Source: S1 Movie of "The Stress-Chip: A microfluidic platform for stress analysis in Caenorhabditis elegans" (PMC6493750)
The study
The authors build a transparent PDMS chip that houses C. elegans in arrays of 50 small arenas under fluid flow, image it on flatbed scanners, and test it with dietary, oxidative and osmotic stress.

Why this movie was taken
It documents the loading step during experimental setup. Day-one adult hermaphrodites are the intended animals; the strain filmed is not stated. Worms are in liquid, and fluid is driven with a syringe whose pressure can be varied; the paper's loading fluid is M9 buffer with 0.01% triton. There is no fluorescent marker; worms look dark on a pale background. One panel shows part of an array. From top to bottom: an open space, parallel loading channels (0.05 mm wide, ending in a 0.028 mm constriction), arenas (0.99 by 3.6 mm at their widest) with an open swim-zone then a crawl-zone of 0.2 mm pillars, and filter channels (0.04 mm wide). No clock or scale bar is visible; frame interval is not stated.

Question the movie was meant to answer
How do worms move and become distributed among the channels and arenas during loading?

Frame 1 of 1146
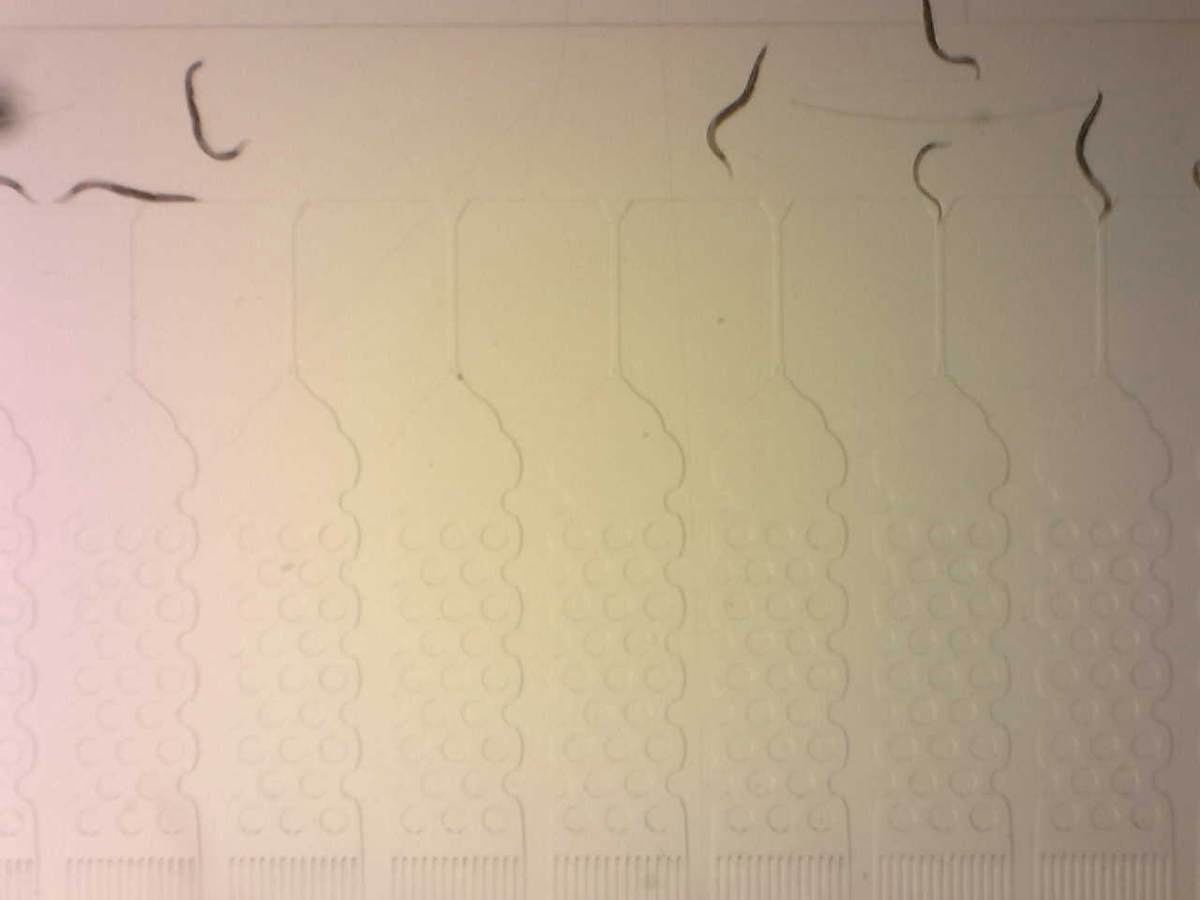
The system is a set of live *C. elegans* outside single-worm-wide passages. Each worm is a pressurised tube in an elastic cuticle. From other work, excitatory cholinergic and inhibitory GABAergic motor neurons make dorsal and ventral body-wall muscles contract in alternation, which bends the body and drives swimming. A day-one adult is roughly as wide as a loading channel, so it should fit only lengthwise and must be squeezed to pass the 0.028 mm constriction. The experiment asks how flow, the worm's own bending and its deformability combine to place animals in arenas, and whether one occupant hinders the next.

Loading has not yet delivered any worm here: every visible arena is empty, and all the animals are in the open space upstream. Their C-shaped and sinuous postures fit active bending, though a still cannot separate muscle activity from bending by flow. Two worms already have a tapered end at neighbouring channel mouths, while another lies along the wall across an entrance, poorly aligned to enter. I cannot tell heads from tails. One of the two at the mouths is thinner and paler, probably a smaller or younger animal that would meet less resistance. Flow probably brought these ends to the openings, but chance exploration remains possible.

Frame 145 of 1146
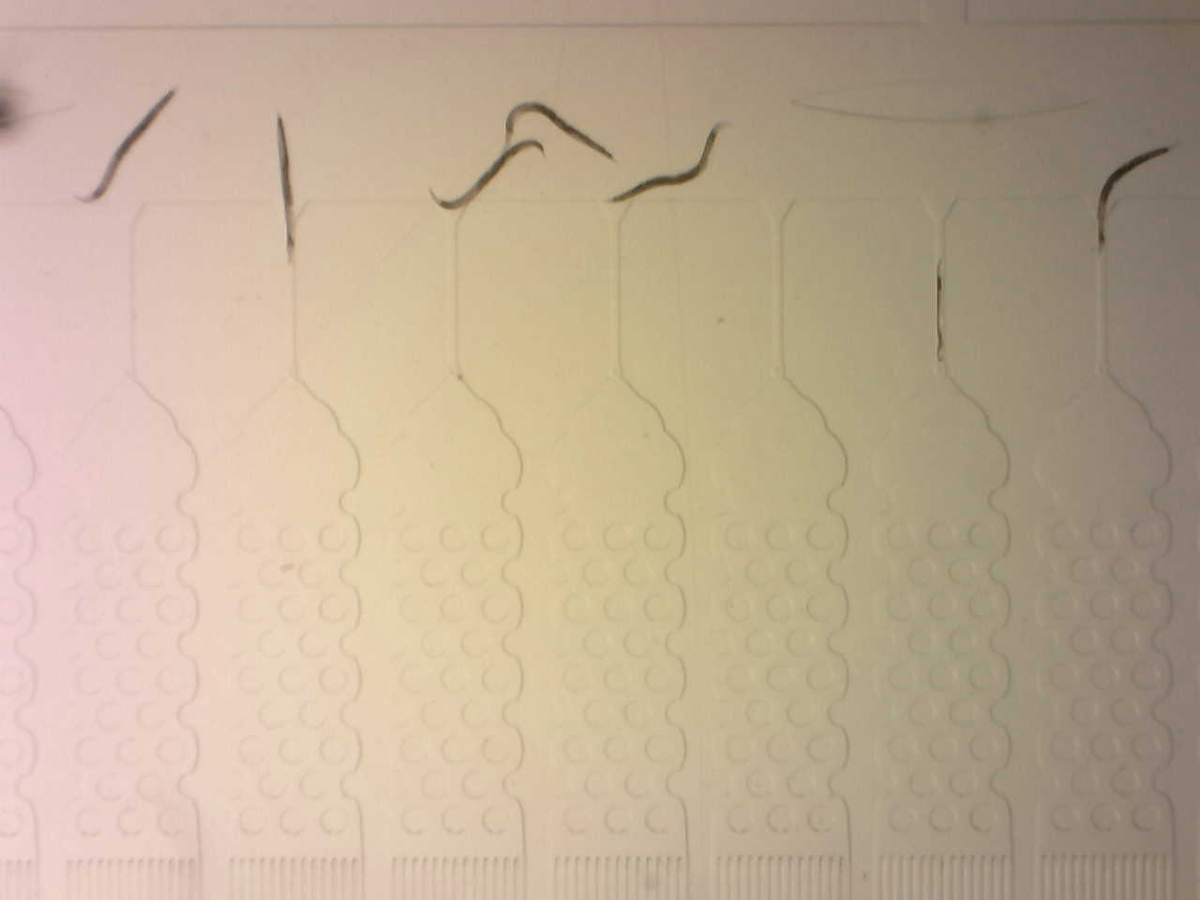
Entry is now sorting the worms by size and alignment: the thin animal has slid completely into its channel, while thicker ones are held with only a tapered end inside. Its inserted tip at first slipped in and out as its free body beat from side to side outside; only late did the whole body pass in, within about 40 frames, and it now lies almost straight with its leading end nearing the constriction. Bending outside therefore worked the tip back as well as forward, and once the walls left little room to bend, flow probably drove much of the movement. It is about two-thirds the length of its neighbours, supporting the earlier idea of a smaller or younger animal.

At the right-hand channel, a thicker worm's free body repeatedly changes its bend while one end stays at the mouth, which favours active muscle contraction over passive bending by steady flow. Another channel gains a worm end, partly loses it and regains it; one animal probably backed out and re-entered, although crowding makes its identity uncertain. Such bending may both help alignment and undo entry. No worm has reached a visible arena.

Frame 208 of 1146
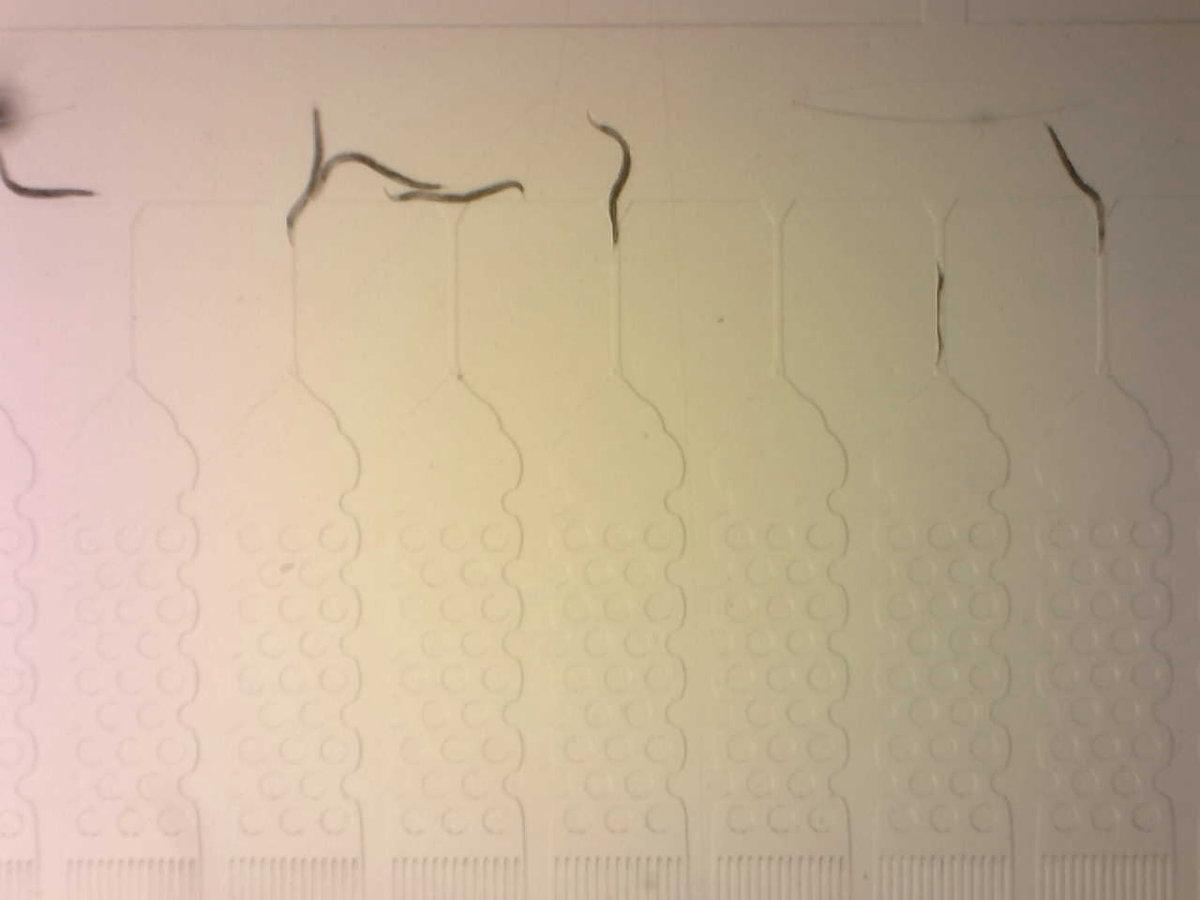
Alignment now limits loading: a worm enters only when its long axis turns into line with a channel. The animal beside the fourth channel lies nearly along the wall with one end at the mouth for most of the interval, then swings upright late and slips that tapered end inside. Its changing curvature suggests that muscle-driven bending helped, with flow probably drawing in the aligned tip. Its neighbour shows the failed geometry, lying broadside across the third mouth with its mid-body sagging toward the opening before flattening along the wall.

Entry remains reversible. The rightmost worm backs almost out as its free body sweeps across, then re-enters; the second-channel worm, long straight, bends and withdraws slightly as another animal comes to overlap it.

The thin worm, wholly inside its channel, makes no passage and slips back by roughly 0.05 mm, away from the narrowing. Small size eased its entry but does not hold it there. The narrowing does not explain backward movement, so inflow is probably too weak to hold a loosely fitting worm, or the animal is backing up by itself. No arena is occupied.

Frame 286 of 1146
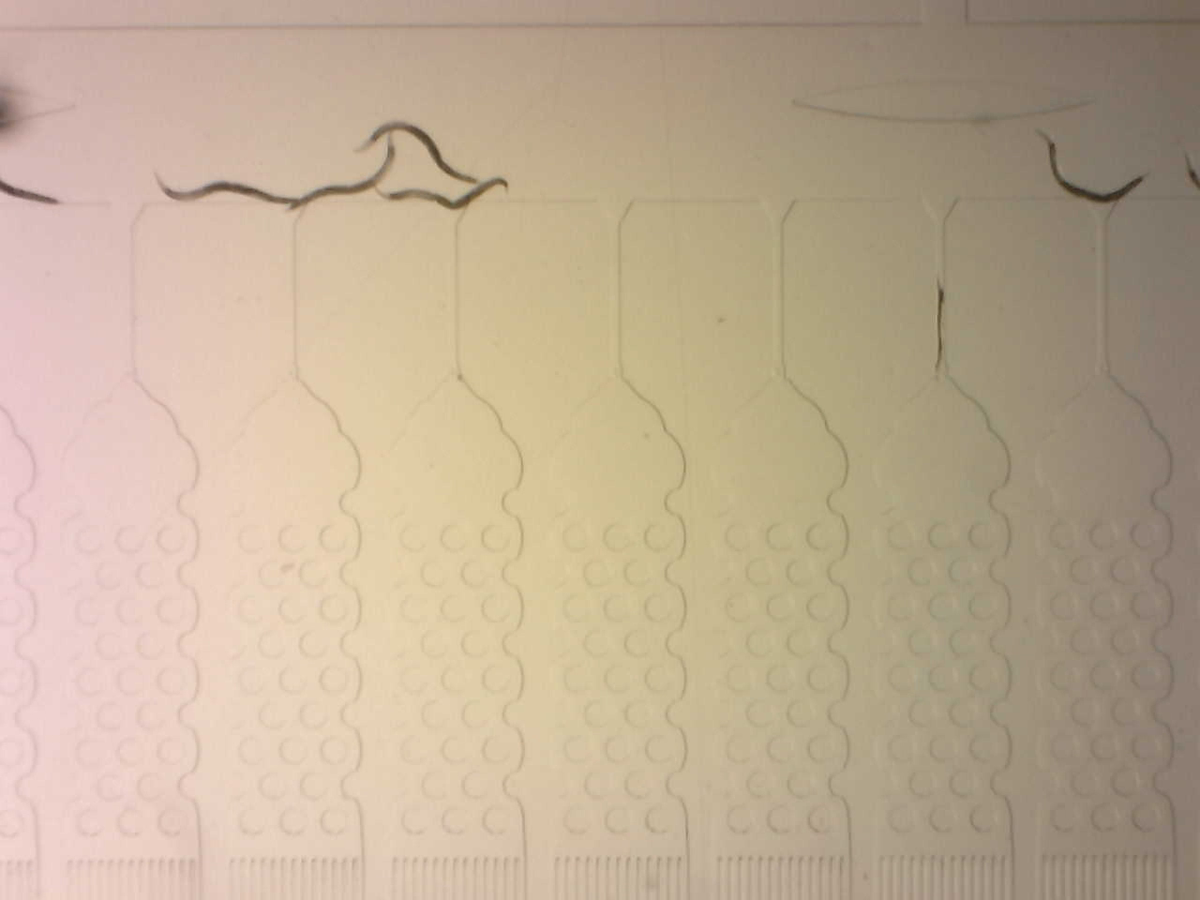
Loading has gone backward: all three thicker worms that had a tapered end inside a channel have lost their hold, so alignment alone does not commit a worm to entry. The second-channel worm tips over and pulls its end free, the rightmost backs out and settles broadside, and the fourth-channel worm withdraws last and moves to join the crowd at the third mouth. Their bends keep changing as they leave, so body-wall muscle probably outpulls a weak inflow acting on only a short inserted tip. The departures fall close together, while the chamber outlines are at their faintest, so a shared drop in syringe pressure may have helped.

The thin worm fits that reading. It slips back very slightly in its channel while the others are letting go, then moves forward by roughly 0.1 mm after the last has left, as the outlines begin to strengthen. Backflow was therefore weak at most, and inflow is probably returning. The third-mouth worm stays broadside with its mid-body kinked into the opening, as if drawn there by residual inflow; folded like this it cannot fit and may obstruct others. No arena is occupied.

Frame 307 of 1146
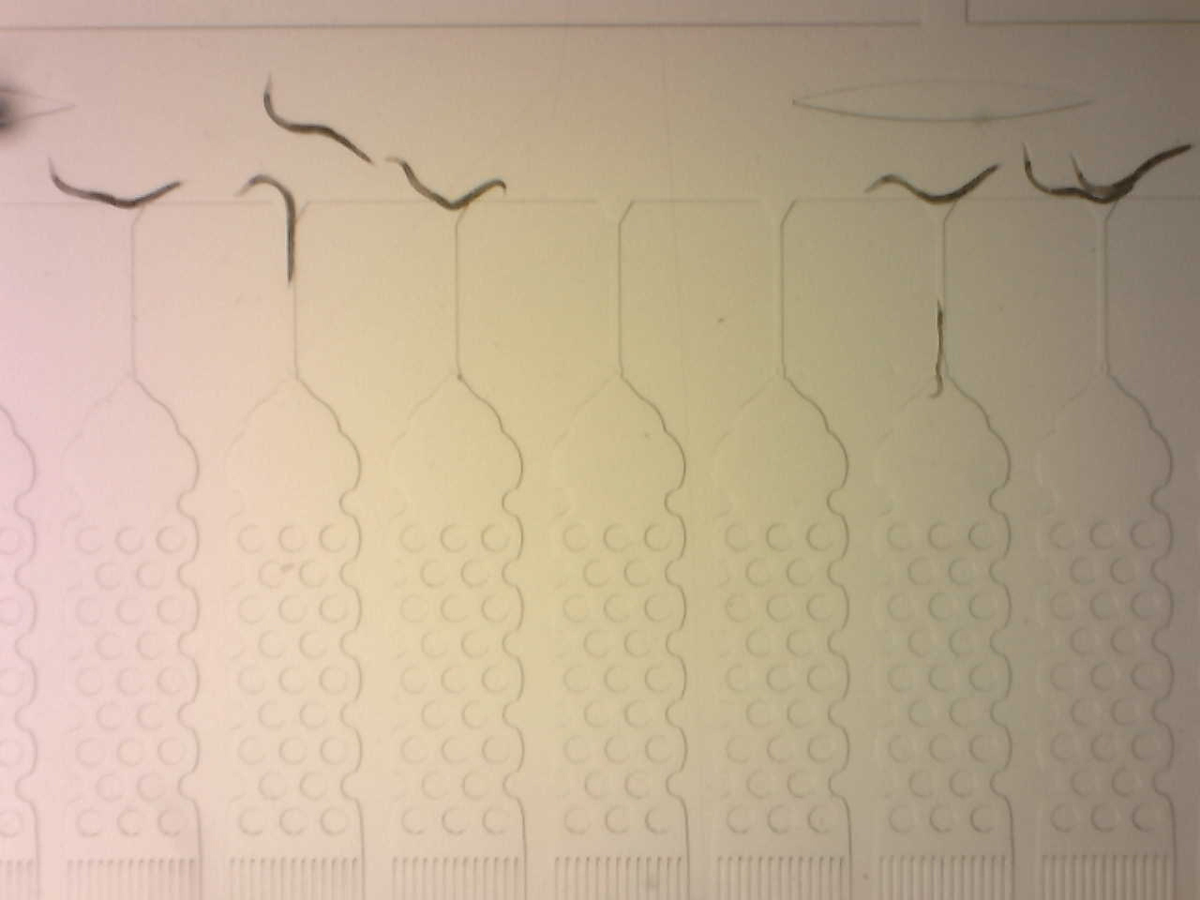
Inflow has probably strengthened, because loading moves forward again at several channels together. The thin worm makes the first arrival: its leading tip clears the constriction into the swim-zone and curls there, while its trailing end slides further down the channel. Free of the walls, the tip can bend again, which fits active muscle, although most of the body is still in the channel.

At the second channel, one of two worms sharing the mouth arches until its tip points down the opening, slips in quickly, then creeps with roughly half its body inside. Its exposed half keeps changing its bend but no longer pulls it out, so deeper insertion probably gives flow and wall contact more hold.

The other shifts to the first mouth and settles broadside, its mid-body sagging inward. Worms at the third, sixth and seventh mouths show the same V shape, two overlapping at the seventh. Inflow probably pins the middle while muscles move the free ends, so mouths capture misaligned worms without loading them.

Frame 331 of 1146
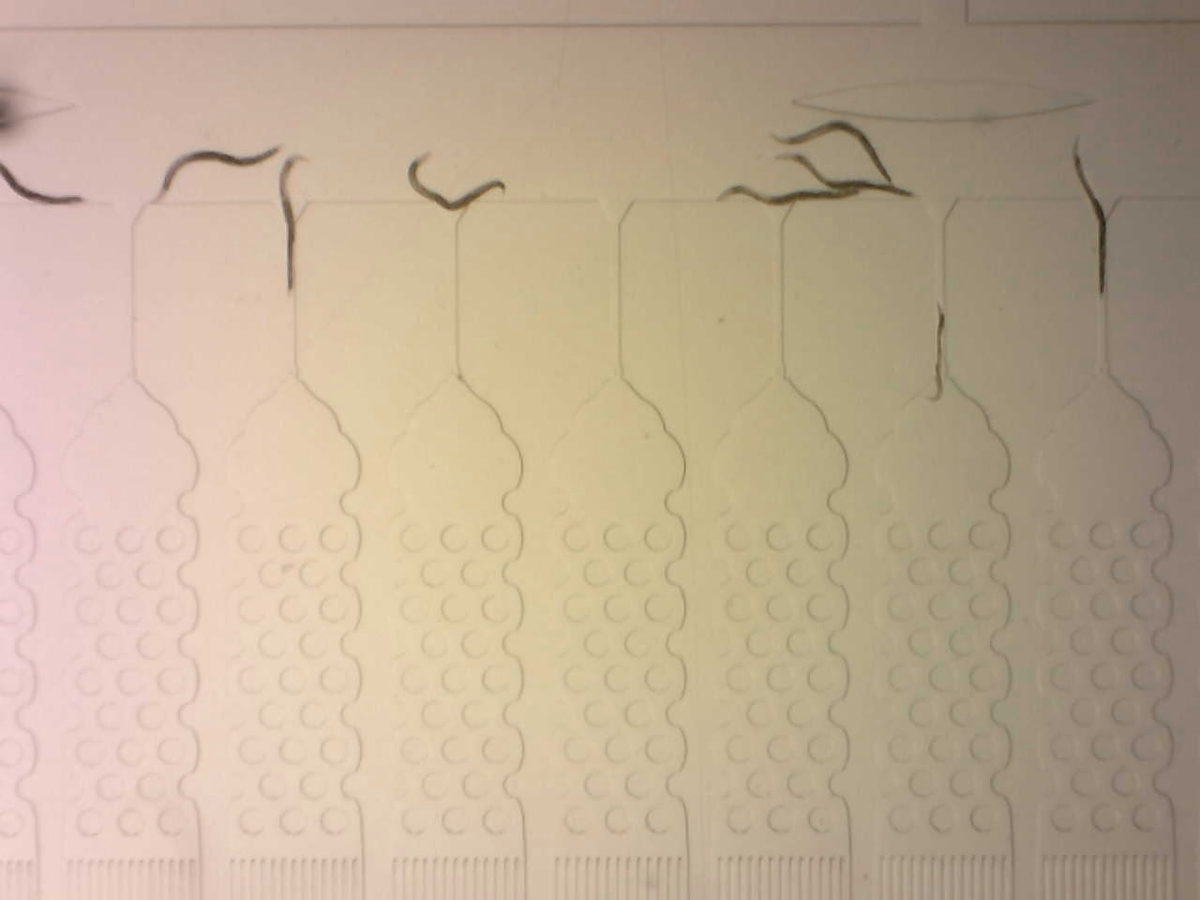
Sideways movement along the wall now redistributes the worms, and lengthwise insertion holds better than broadside capture. The animals at the first, sixth and seventh mouths all leave toward lower-numbered channels, and the free-swimming worm drifts the same way. A weak cross-current probably adds to their own bending. The previous note overstated capture: only the third-mouth worm remains pinned, its free end curling, while the seventh-mouth pair slides past the sixth mouth and bunches with another worm near the fifth.

Vacating the seventh mouth lets a newcomer in. It arrives obliquely, end first, then quickly slips about half its body inside before slowing. The second-channel worm resists displacement at a similar depth, even as its exposed half bends to alternate sides, strong evidence of active muscle. Both probably stall where the wider mid-body meets the narrow channel. The thin worm makes no clear progress with its tip in the swim-zone, so inflow remains weak or friction at the constriction high.

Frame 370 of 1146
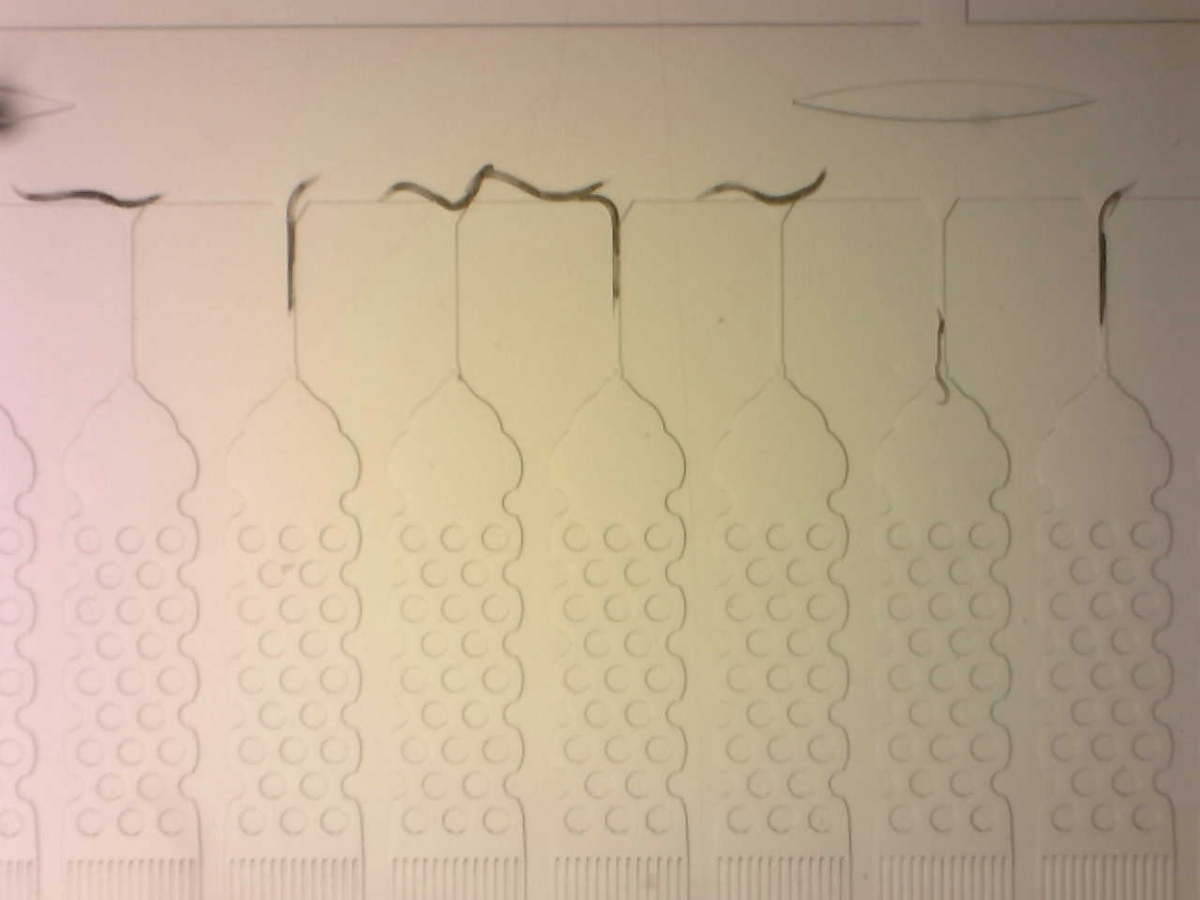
The worm crowd disperses sideways, and loading spreads to a third adult-sized animal. The bunched trio reaches the fifth mouth, then one animal drifts on to the fourth, lies broadside there and slides toward the third without entering. Another from the trio then probably takes the vacated opening: it presents an end and quickly slips about half its body inside, while the third stays broadside at the fifth. Drift toward lower-numbered channels still fits a weak cross-current, but orientation on arrival decides the outcome.

The second- and seventh-channel worms creep deeper as their exposed halves keep changing their bend. The previous note's "stall" was therefore too strong: the snug channel probably slows their wider mid-bodies without blocking them, with modest inflow outweighing their attempts to bend free.

The thin worm gains little ground, but its tip reverses its curl in the swim-zone, which favours living muscle over passive trailing in flow. No arena yet holds a whole worm.

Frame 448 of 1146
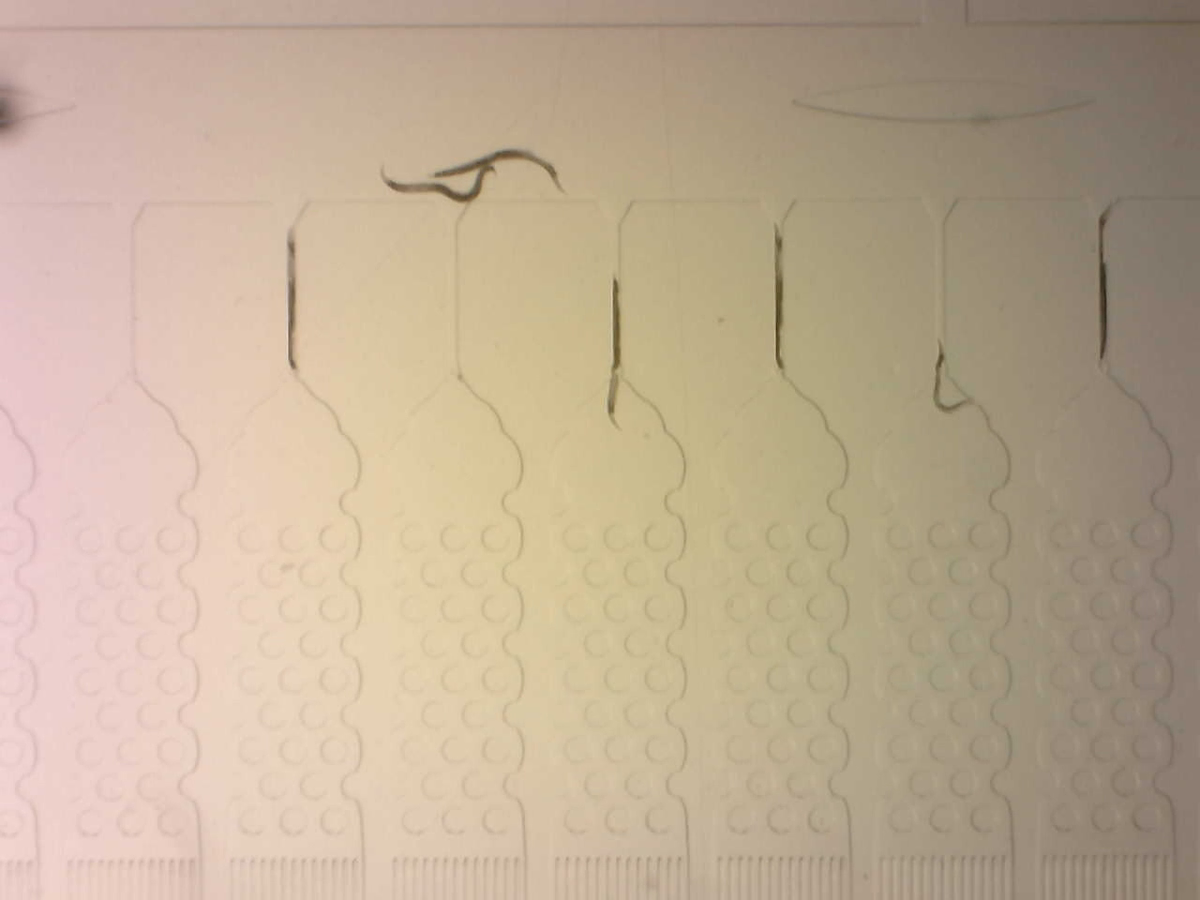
Loading now passes its main step: four adult-sized worms lie wholly inside separate channels, and control shifts from alignment at the mouth to squeezing through the constriction. The second- and fourth-channel worms lose their exposed ends first and the seventh follows more gradually. The fifth-mouth worm turns from broadside to end-first, sweeps its free body about with the tip held at the mouth, then slips in abruptly. Such coordinated progress suggests sustained inflow, with bending mainly helping alignment. In the last few frames, however, the second, fifth and seventh worms slide back together by roughly 0.04-0.07 mm, which points to a shared drop in pressure.

The fourth-channel worm slowly feeds its leading end into the swim-zone, while the second has halted at its constriction since mid-interval. An adult can therefore deform through the narrowing, probably by displacing internal fluid and soft tissue within its flexible cuticle; girth or which end leads may explain the difference. The thin worm first backs about 0.1 mm up its channel while the adults move in, so it probably moved by itself against weak inflow; it then slips forward by about 0.3 mm and bends freely in its arena.

Two worms remain tangled broadside at the third mouth, still bending, so inflow does not overcome poor alignment. The first-mouth animal has left, and no arena holds a whole worm.

